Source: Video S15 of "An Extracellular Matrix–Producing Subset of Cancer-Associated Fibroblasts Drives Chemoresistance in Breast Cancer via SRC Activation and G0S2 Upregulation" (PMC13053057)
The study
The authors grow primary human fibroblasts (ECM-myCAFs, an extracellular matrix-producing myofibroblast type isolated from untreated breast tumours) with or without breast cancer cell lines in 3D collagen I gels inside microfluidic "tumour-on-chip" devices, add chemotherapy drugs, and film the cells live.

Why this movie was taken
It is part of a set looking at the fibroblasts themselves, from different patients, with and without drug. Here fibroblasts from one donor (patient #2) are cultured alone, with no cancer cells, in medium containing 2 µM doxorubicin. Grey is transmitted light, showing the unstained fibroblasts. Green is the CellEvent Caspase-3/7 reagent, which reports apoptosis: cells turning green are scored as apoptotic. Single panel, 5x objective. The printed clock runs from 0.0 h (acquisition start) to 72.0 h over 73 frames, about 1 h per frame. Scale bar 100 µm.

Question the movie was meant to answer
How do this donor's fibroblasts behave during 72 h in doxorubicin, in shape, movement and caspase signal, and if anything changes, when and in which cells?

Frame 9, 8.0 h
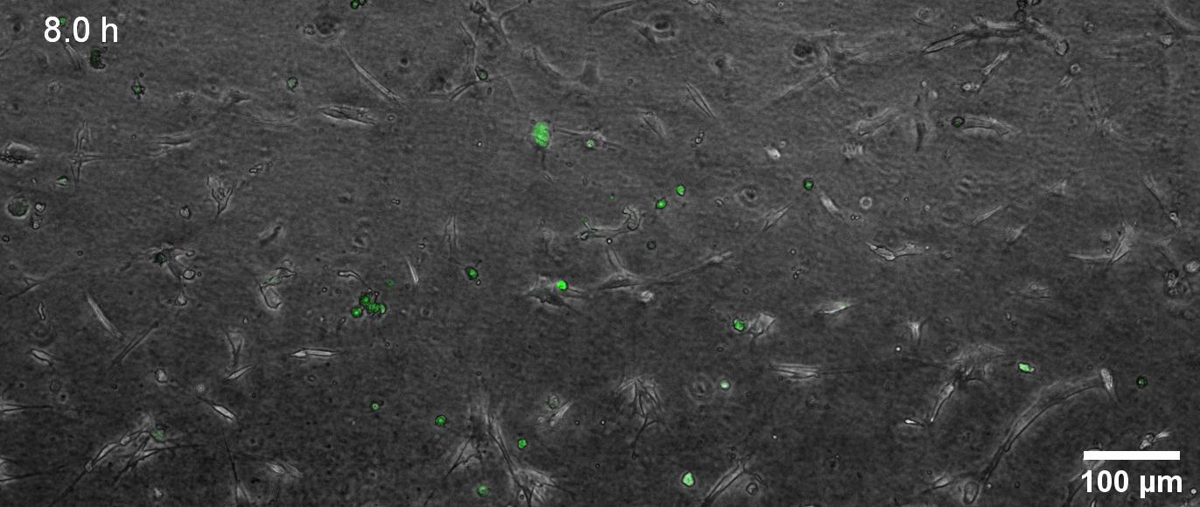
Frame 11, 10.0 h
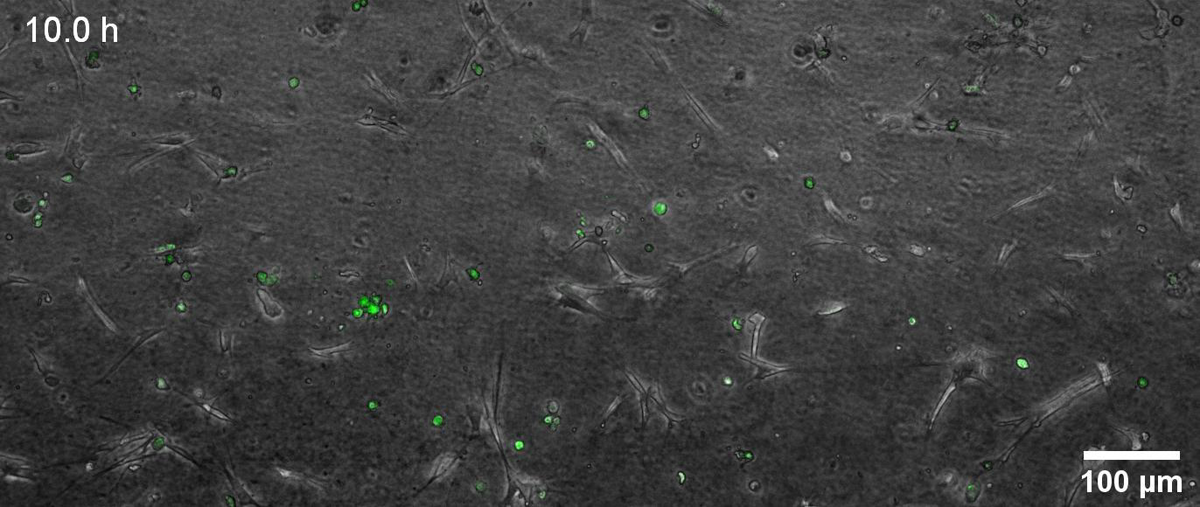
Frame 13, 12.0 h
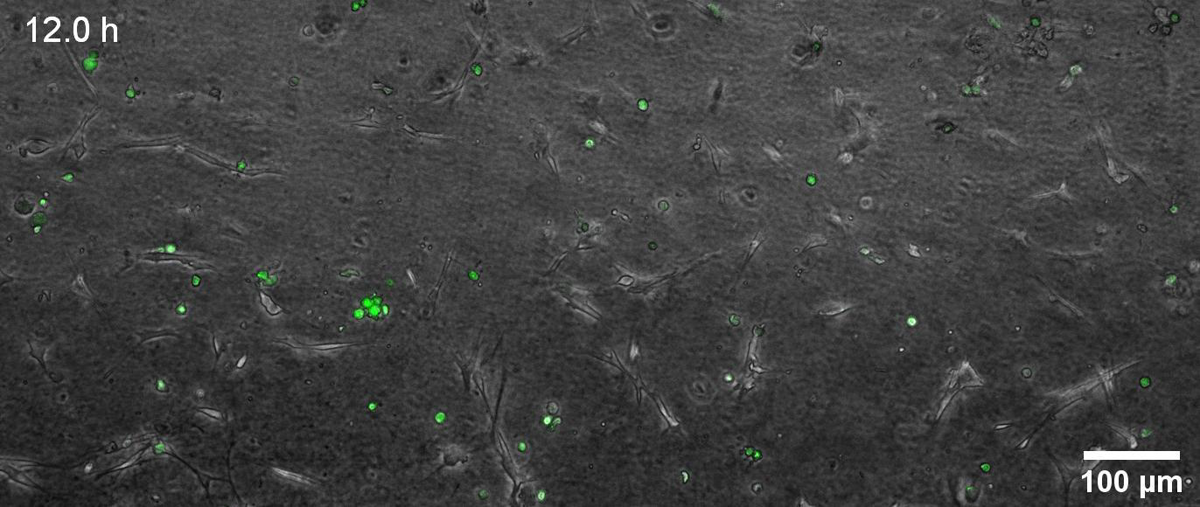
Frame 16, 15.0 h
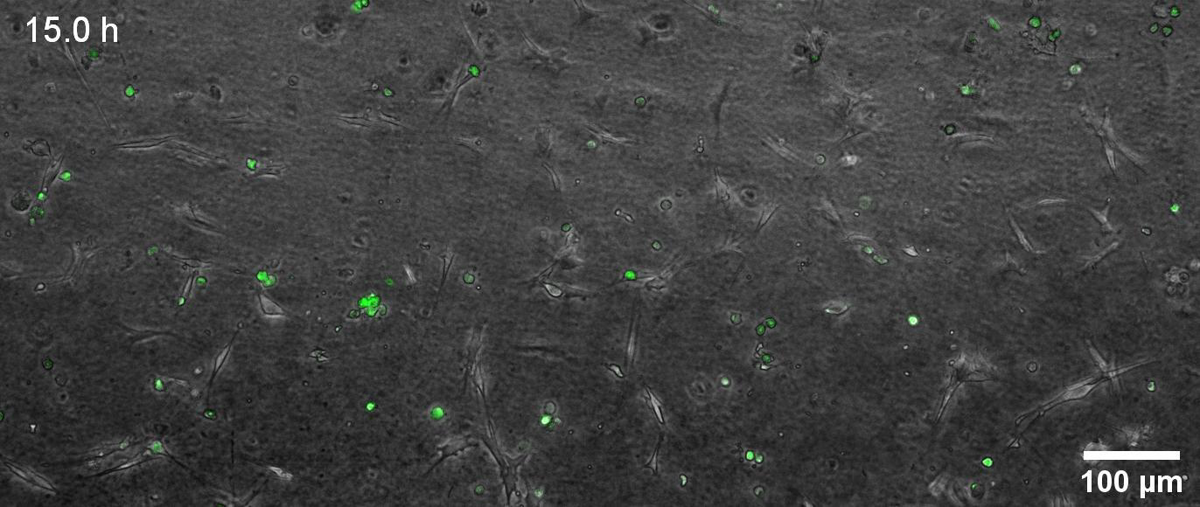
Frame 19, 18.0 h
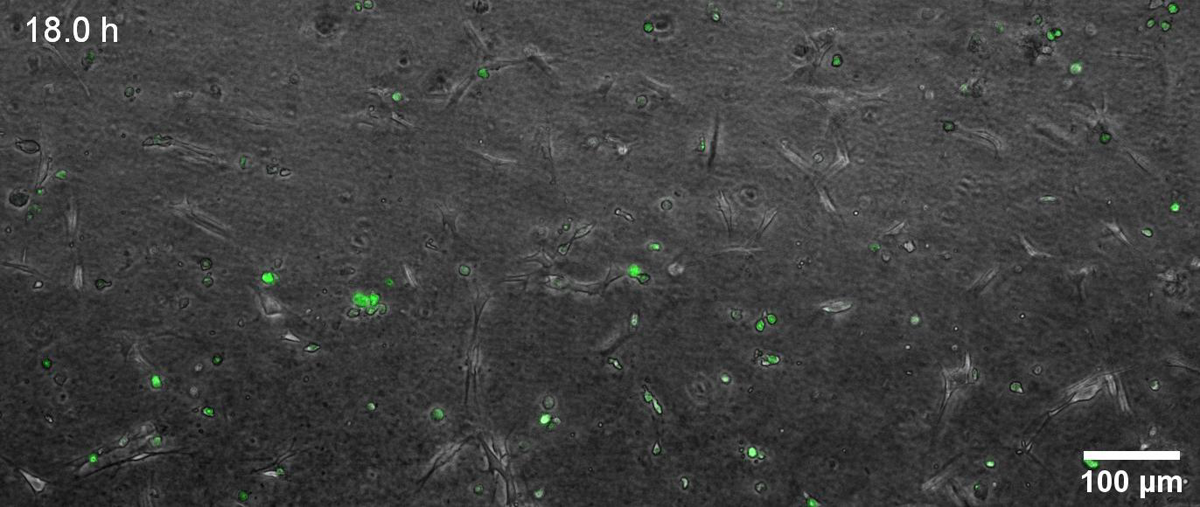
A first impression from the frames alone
Caspase-positive corpses often flare just before they go dark, at very different times. Seen: several bodies with steady signal brighten, and in some the labelled spot enlarges or changes outline, before most signal is lost within about 1 to 2 h. Neighbours in the same frames keep theirs. The wait from first signal to loss varies from a few hours to nearly 20 h. Established: the reporter dye binds DNA, and late apoptotic membranes can become permeable, in some cells through caspase-3 cleavage of gasdermin E. Inference: the flare may mark membrane failure, with nuclear swelling or a last entry of unreacted probe, followed by dye or DNA loss. If so, this reporter carries a hidden second clock, the time from caspase activation to lysis. The notes describe the loss but not the preceding flare as a repeated pattern.

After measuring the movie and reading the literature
Some dead cells flare before going dark
In 30 of 127 dead fibroblast bodies whose green caspase signal fell abruptly in one movie, the signal first jumped well above its earlier climb, often as the body changed appearance; this fits a dead cell swelling or bursting, but no test for an open membrane was made.

The test that would settle the mechanism, an impermeant dye or another direct measure of an open membrane, could not be run on these files. What follows is a signal pattern with a probable cause.

Under doxorubicin these fibroblasts round up, turn green and remain as small corpses. The first reader saw corpses brighten just before going dark. That is real in a minority. Of 127 bodies with an abrupt loss, 30 stood more than 1.5-fold above their own extrapolated climb in the last frames; simulated smooth climbs do so in 0.4-7%. With stationary tracks only, it is 22 of 104. Many bodies show no flare, and the median excess over the climb is just 1.09. Smaller flares cannot be told from noise.

Selecting drops favours high preceding points, so I also aligned on the largest transmitted-light change. Then 16% of 131 bodies were more than 1.5-fold bright, against none of 350 other frames, and the signal usually halved. Green may leak slightly into the grey image through compression, so this is strong support, not a fully independent test.

In the clear examples a shrunken, dark-rimmed corpse becomes larger and paler in the same frame. Green area rises during the flare, but is not larger afterwards (p=0.65), and bodies without a flare also change optically. Focus and lamp flicker are poor accounts, since summed light rises and neighbours stay level. Display clipping is a real hazard, probably behind several S14 cases; the effect persists in the 33 unsaturated events here. Three of the five named examples are clear, one is weak and one was not matched.

Losses run from 8 to 63 h, and lags from first signal to peak reach 30 h. Among five other movies, only MDA-MB-231 cells in doxorubicin repeat the pattern with adequate numbers, and there the light-change test shows little drop. Paclitaxel fibroblasts give a few striking cells; untreated and resistant fibroblasts are inconclusive or negative.

Terminal swelling and membrane failure is my best explanation, at about 60%. The source of extra light is unknown and gasdermin E is untested; secondary necrosis can occur without it (PMC12697764).

The source paper, in Fig. 3 and the passages read, reports neither flare nor loss. Reporter loss at secondary necrosis, 45 min to 3 h after caspase activation, is known from a FRET sensor (PMC5253725). Only the brightening before loss, and the longer lags, were not found in a limited search.

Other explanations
Percentages are judgements and overlap, since several can act together.

1. End of the caspase ramp, with no separate flare (20%): for: median flare over ramp is only 1.09 and most bodies have none. Against: one-frame doublings such as 4.8k, 6.1k, 11.0k, 2.9k.

2. Selection or noise (10% as the whole account): for: the >1.25x null reaches 23%. Against: >1.5x and the light-aligned test.

3. Display unmasking or compression (10%): green clips at 255 over bright grey, so a refractile body turning grey can expose hidden green; likely in several S14 cases. Against in the main movie: 30% of 33 unsaturated events still exceed 1.5x. Only 33 of 127 could be tested this way.

4. Passage through focus (5-10%): against: summed light in r<=12 rises as much as r<=8, and neighbours stay level. No z-stack exists, so it is not excluded for single bodies.

5. Doxorubicin displacing or quenching the dye (10%, could add to the loss): against: flare-then-drop bodies in paclitaxel S16, but that rests on five events, one of them stationary.

6. Tracking swap or overlap: explains some of the largest ratios (x634 y271); 22 of 104 remain after the stationary filter.

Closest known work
Nearest: PMC5253725 (opened by passages). A live FRET caspase sensor shows sudden probe release after cleavage (secondary necrosis), on average 45 min to 3 h after caspase activation. Same: a per-cell delay from caspase activation to lysis, read as reporter loss. So the "second clock" idea is already known. Differs: genetically encoded soluble probe in cancer lines, shorter delays, no pre-loss brightening in the passages read. What is left as new: the brief brightening of a DNA-binding caspase dye before loss, in 30 of 127 fibroblast bodies, and lags up to 30 h.

PMC8720079 (opened): GSDME accelerates SYTOX Blue staining and supports dextran entry before it; no CellEvent flare in the passages read.
PMC12697764 (opened; abstract): secondary necrosis can occur without GSDME.
PMC8034728 (opened): STAMP, same dye; treats green as a red-to-green transition in the passages read.
PMC4683324 (opened): CellEvent with DIC time-lapse; no flare in the passages returned.
PMC5682879 (abstract only): death and lysis are separable in pyroptosis.

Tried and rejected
First drop detector misplaced the drop: it gave 14% against 6% >1.25x in the main movie and, against the reading, 5% against 13% in S2. Replaced by a largest-two-frame-fall detector with simulated nulls (a check stopped on an indexing error). Flare over prior maximum was dropped because its null is nearly as high as the data at >1.25x (52% against 56%). A lasting increase in green area was tested and not found (p=0.65). Two montage rows in a check had swapped coordinates and were redone in a check. The earlier claim that late stills undercount deaths was removed: it was not tested. Absolute intensity is not recoverable because the display is background-clipped, saturated and compressed. Unsaturated flare counts in other movies are too small to use.

